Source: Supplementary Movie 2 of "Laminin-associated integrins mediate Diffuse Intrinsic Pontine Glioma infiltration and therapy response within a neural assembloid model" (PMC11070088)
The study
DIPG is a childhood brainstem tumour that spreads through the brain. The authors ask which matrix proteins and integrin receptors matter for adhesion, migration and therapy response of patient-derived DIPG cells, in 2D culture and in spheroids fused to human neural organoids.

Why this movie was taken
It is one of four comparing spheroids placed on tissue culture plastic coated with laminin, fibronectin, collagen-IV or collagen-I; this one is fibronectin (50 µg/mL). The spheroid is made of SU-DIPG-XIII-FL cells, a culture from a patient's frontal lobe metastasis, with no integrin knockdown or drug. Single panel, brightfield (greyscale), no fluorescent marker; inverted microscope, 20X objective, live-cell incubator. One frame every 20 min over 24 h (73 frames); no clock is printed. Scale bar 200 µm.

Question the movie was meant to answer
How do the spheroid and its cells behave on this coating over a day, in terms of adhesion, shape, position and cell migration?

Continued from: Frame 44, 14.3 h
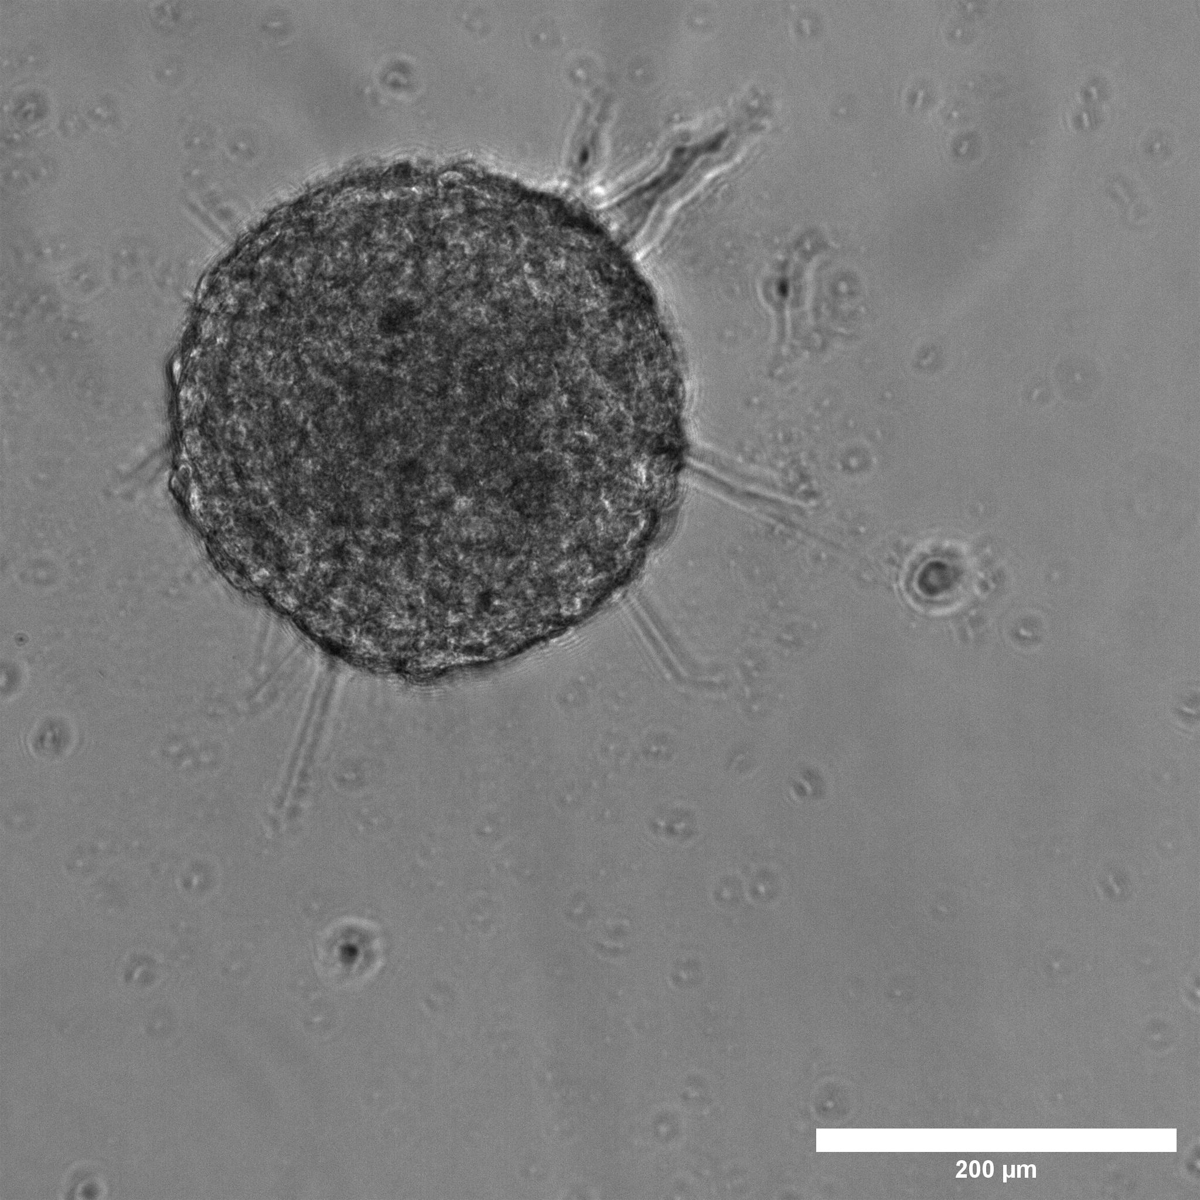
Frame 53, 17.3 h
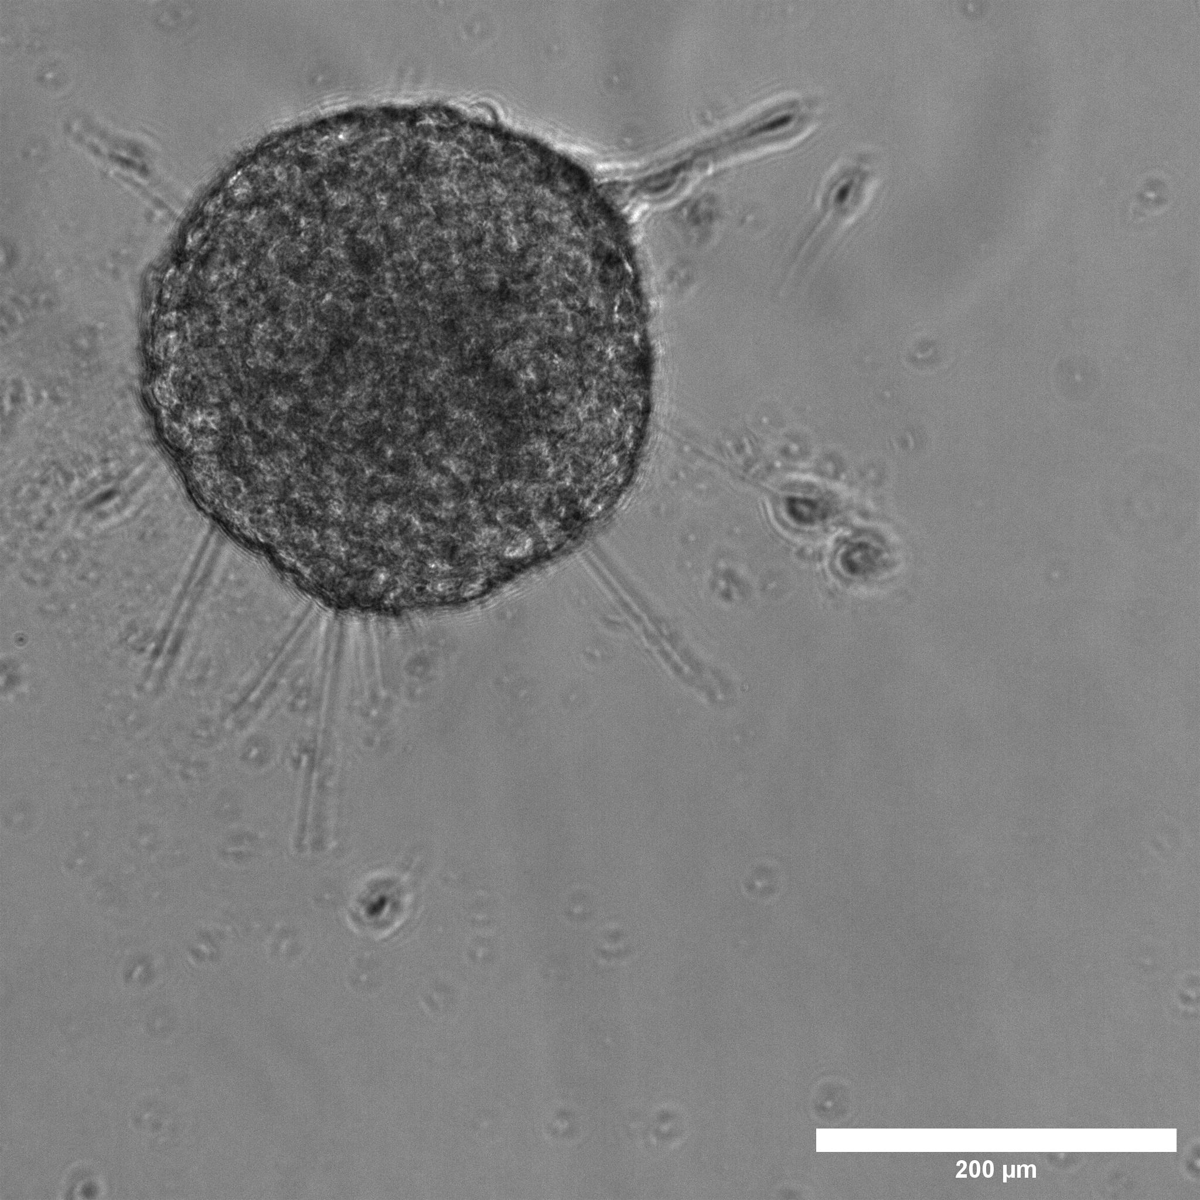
The DIPG cells are now leaving more effectively, while the spheroid's own travel slows. It moved about 38 µm, roughly 16 µm/h until 16.0 h and nearer 9 µm/h afterwards, still round and about 285 µm wide. More processes now grip around the rim, so opposing pulls probably cancel more fully. On the trailing side one kinked process straightened and lengthened to about 110 µm with its tip nearly fixed, as expected of an anchored process under tension.

One cell emerged at the trailing rim by 16.0 h, moved its soma along an existing process, and lay about 100 µm out by 17.3 h, still on a faint tether. It now abuts a rounded cell that had shifted about 40 µm toward the spheroid, perhaps pulled by that process. Other bodies advanced on processes elsewhere, including the leading flank.

The elongated escapee migrated about 60 µm with a trailing process, so fibronectin supports single-cell movement without spheroid traction.

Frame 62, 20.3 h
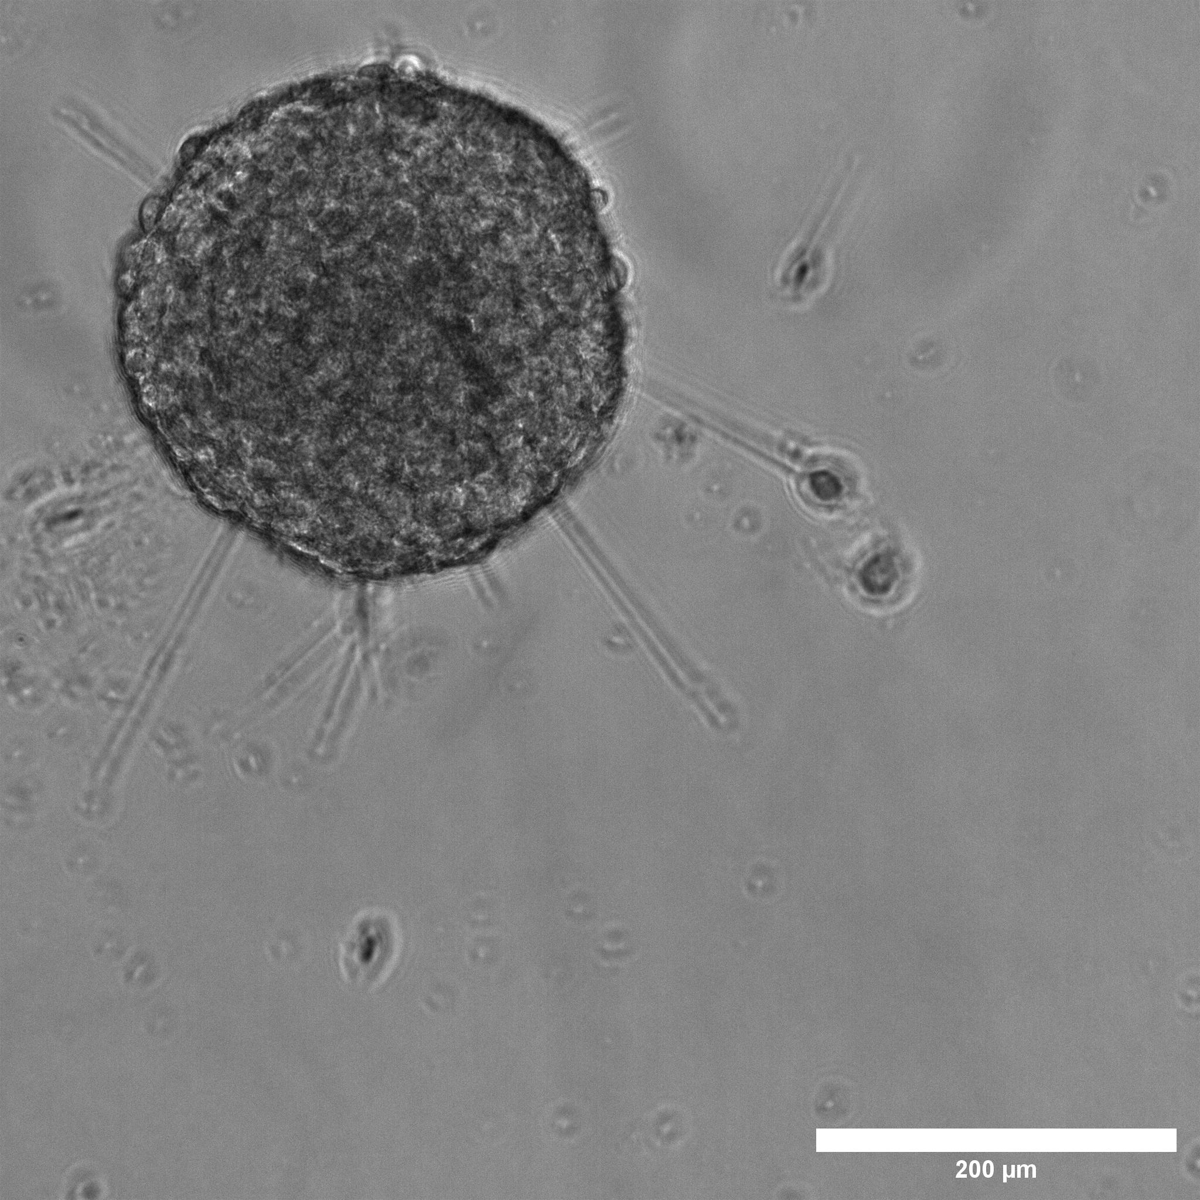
The DIPG cells keep renewing their grip process by process, so pulling forces stay nearly balanced and the spheroid creeps only about 24 µm (8 µm/h), still round and about 285 µm wide. One process on the trailing side pushed its tip outward about 75 µm, reaching roughly 170 µm: active growth, beyond passive stretching. A neighbour kept its tip until 18.3 h, then shortened abruptly, probably as adhesion failed. The thick, body-bearing process on the trailing flank collapsed between 17.3 and 17.7 h, leaving a rounded body at its base that had merged into the rim by 18.0 h. This is probably a retraction, and a fast one.

Clear, dome-like bulges up to about 20 µm across began to swell from the spheroid's rim at about 18 h. They could be large blebs or surface cells loosening or in poor health; brightfield cannot tell which.

The elongated escapee reversed: its soma moved about 55 µm along its former trailing process, mainly after 18.7 h, leaving a new tail behind. Fibronectin evidently lets single cells repolarise. The earlier rounded emigrant elongated and moved away after 19.3 h, so its rounding was reversible.

The tethered cell, about 125 µm out, parted from its rounded neighbour after their brief contact. Its tether is now stout and straight, suggesting tension.

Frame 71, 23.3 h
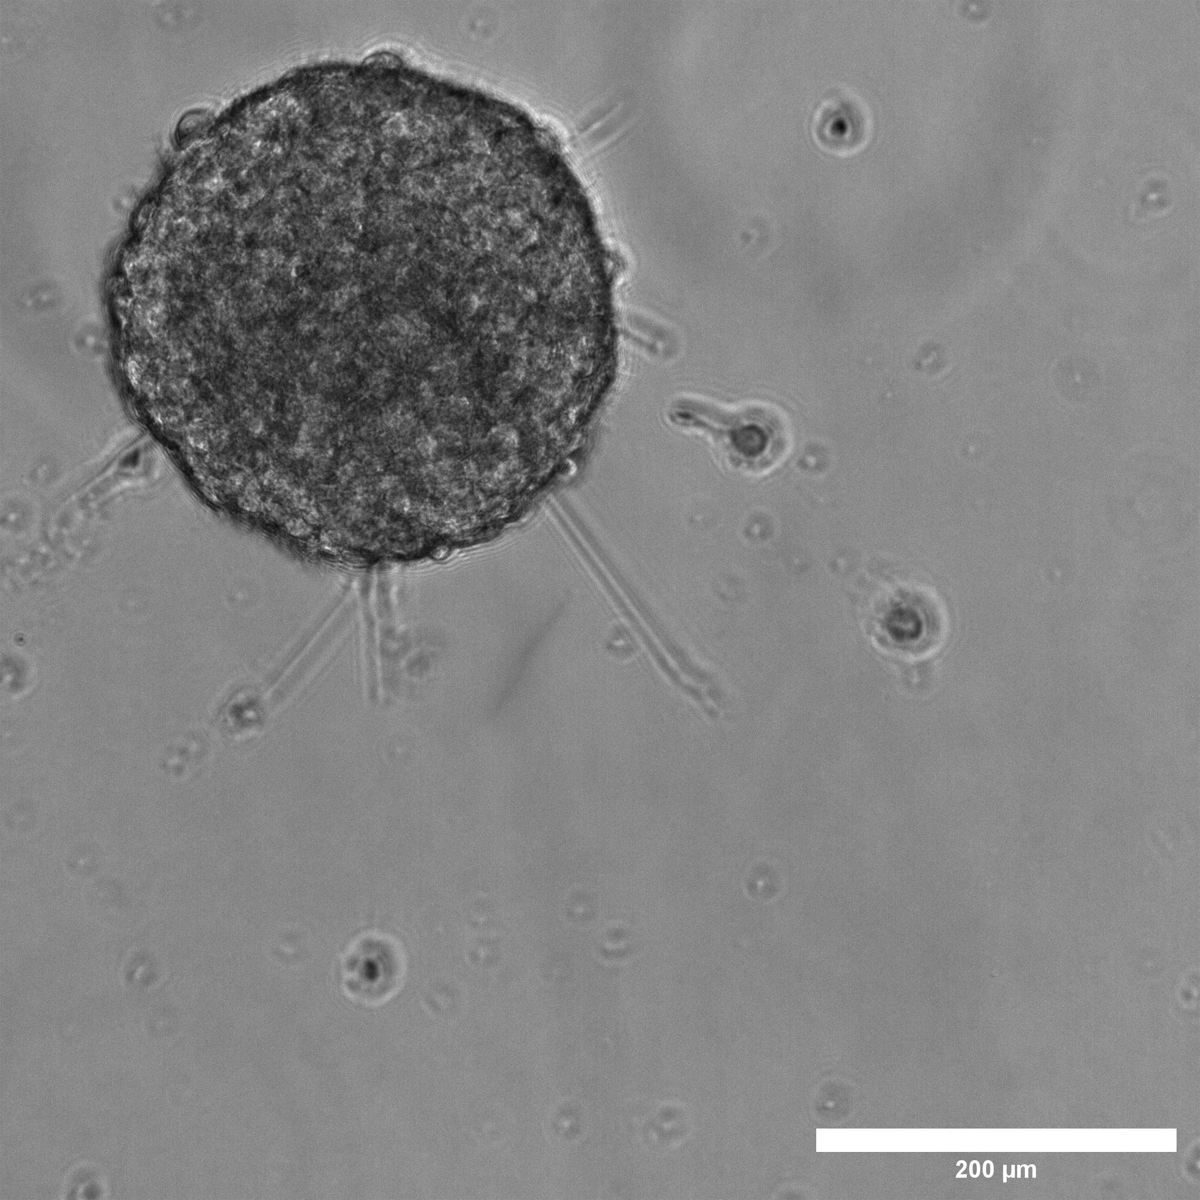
The DIPG cells keep making and breaking grips on the fibronectin, and the spheroid has almost stalled, creeping only about 8 µm. It remains round and about 280 µm wide, so after nearly a day local traction has still not overcome cohesion. Clear bulges about 20 µm across persist on its rim, a sign that some surface cells are blebbing, loosening or unwell.

The longest process grew to roughly 215 µm by 22.0 h, then vanished within 20 min, probably because its tip adhesion failed under tension. Another persisted with a nearly fixed tip. A loose clump drifted several hundred micrometres around the trailing side of the spheroid and passed along one process to its tip. Because it came from outside the rim, it is not an emigrating cell, although contact with processes may guide it.

The tethered cell was first drawn inward about 45 µm, mostly before 22.0 h. Its tether still reached the rim at 23.0 h and had parted by 23.3 h, leaving it free with a blunt tail. On the flank facing travel, a body was hauled to the rim.

The elongated escapee reversed again, moving about 85 µm along its process, which shortened until the cell rounded: it is motile, but its polarity is unstable.

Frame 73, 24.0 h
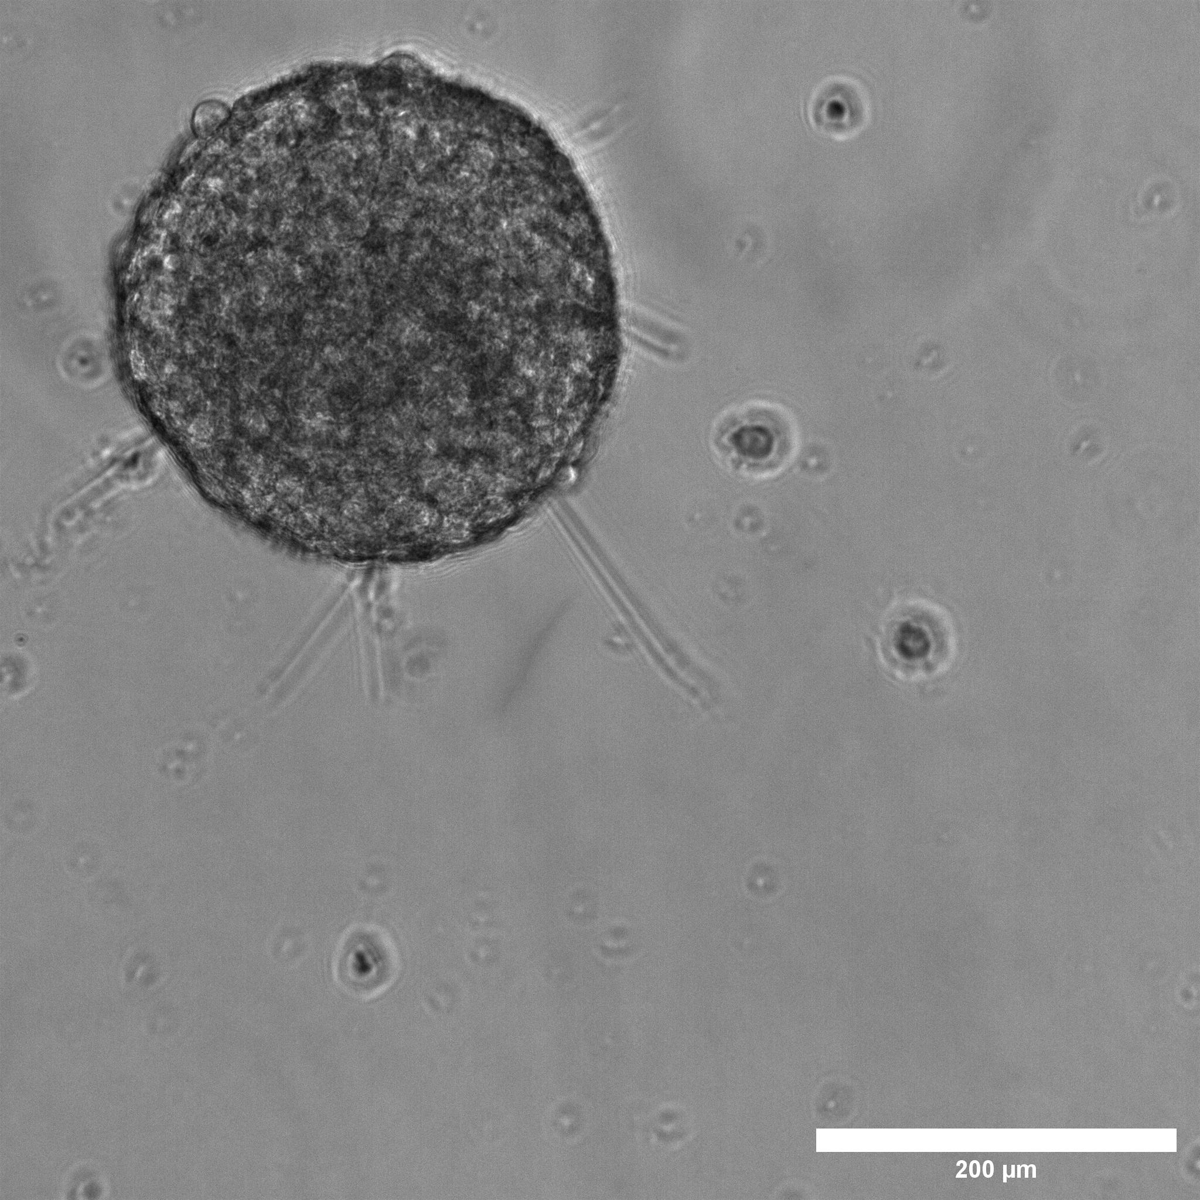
The DIPG cells end the day with the spheroid held nearly still. It shifts only about 2–3 µm and stays round and about 280 µm wide, with clear bulges still on its rim, while the long process beside the newly freed cell keeps its tip fixed, as expected of lasting anchorage.

The freed cell pulls its blunt, roughly 45 µm tail into a nearly stationary soma, mostly by 23.7 h, and is round by 24.0 h. The tail's adhesion probably failed before the soma's, and no new leading process followed. All four separate cells are now rounded; the others shift only about 7–13 µm in different directions, so single-cell grip on fibronectin looks intermittent.

The loose clump at another process tip moved about 70 µm away by 23.7 h and was gone by 24.0 h. That is too fast for crawling, so its brief stay at the tip did not become firm adhesion.

Over 24 h, fibronectin supported traction, spheroid travel and limited, reversible escape, but not spreading.

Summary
The DIPG spheroid behaves as a contest between cell-cell cohesion, which keeps it a ball, and grip on fibronectin, probably through integrins and actomyosin. At 0 h it was round, about 290 µm wide, with no visible protrusions. Short processes appeared from 2.3 h and were long and straight around much of the rim by 6 h. From about 6 to 16 h, apparently unbalanced pulling moved the whole spheroid past stationary debris at roughly 15–24 µm/h, fastest around 12–14 h, when its path also turned. It slowed after 16 h and nearly stalled after 20 h, probably as opposing pulls balanced, ending about 230 µm from its start.

Cells moved along processes in both directions: some escaped (by about 8.3, 13 and 14 h, and between 23.0 and 23.3 h), others were drawn back. Separate cells elongated, reversed and rounded up, and at 24 h all four were round. From about 18 h clear bulges swelled on the rim. The spheroid never flattened and ended about 280 µm wide, with several processes still attached.

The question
The movie answers this clearly for shape and position, and partly for adhesion and migration. On fibronectin the spheroid adheres through discrete, renewable processes (6.0–24.0 h), stays round (0.0 and 24.0 h) and travels about 230 µm (compare 0.0, 14.3 and 20.3 h). Few cells leave, and their migration is intermittent (14.3 and 20.3 h elongated or tethered, 24.0 h rounded). Adhesion therefore supports traction but not spreading or a migrating sheet.

The companion movies place this in between. On laminin many cells had already crawled out by 3 h and surrounded the spheroid for the rest of the day; on collagen-I and collagen-IV no comparable long processes were seen, and the spheroids wandered only about 40–65 µm at most. With one spheroid per coating, this is a comparison of examples, without a measure of variability. Another cell line offers a parallel: CHO cells with α6β1 migrate faster on laminin than those with α5β1 on fibronectin (PMC3391238). This movie does not show which integrin acts.

Contacts beneath the opaque ball are hidden, and drifting loose bodies can mimic emigrating cells. The interior texture moved with the outline, which favours sliding over rolling without proving it.

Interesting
1. The spheroid travels as a unit, then stalls as processes oppose each other. This could be a tug-of-war that moves tumour clusters collectively. Displacement is certain; the mechanism is moderately likely, because the process-free collagen spheroids also drifted, though less far. Cutting processes by laser, traction force microscopy and tracking labelled internal nuclei would test it and separate sliding from rolling.

2. Cell bodies move outward and back along processes that can exceed 200 µm. The processes may act as both tracks and tethers, like the tumour microtubes of other gliomas, which extend and retract and carry nuclei (PMC10684558). I am fairly sure of the two-way traffic, but not of that identity. Sparse membrane and nuclear labels, plus actin or microtubule inhibitors, would show whether bodies move within their own process or along a neighbour's.

3. Separate cells repeatedly reverse and round up. Adhesion or polarity may be unstable without neighbours; division or declining health could explain some rounding. No division was seen, and the late rim bulges make health worth checking. I am confident of the behaviour, unsure of the cause. Paxillin and viability reporters, integrin activation and varied fibronectin density would distinguish these.

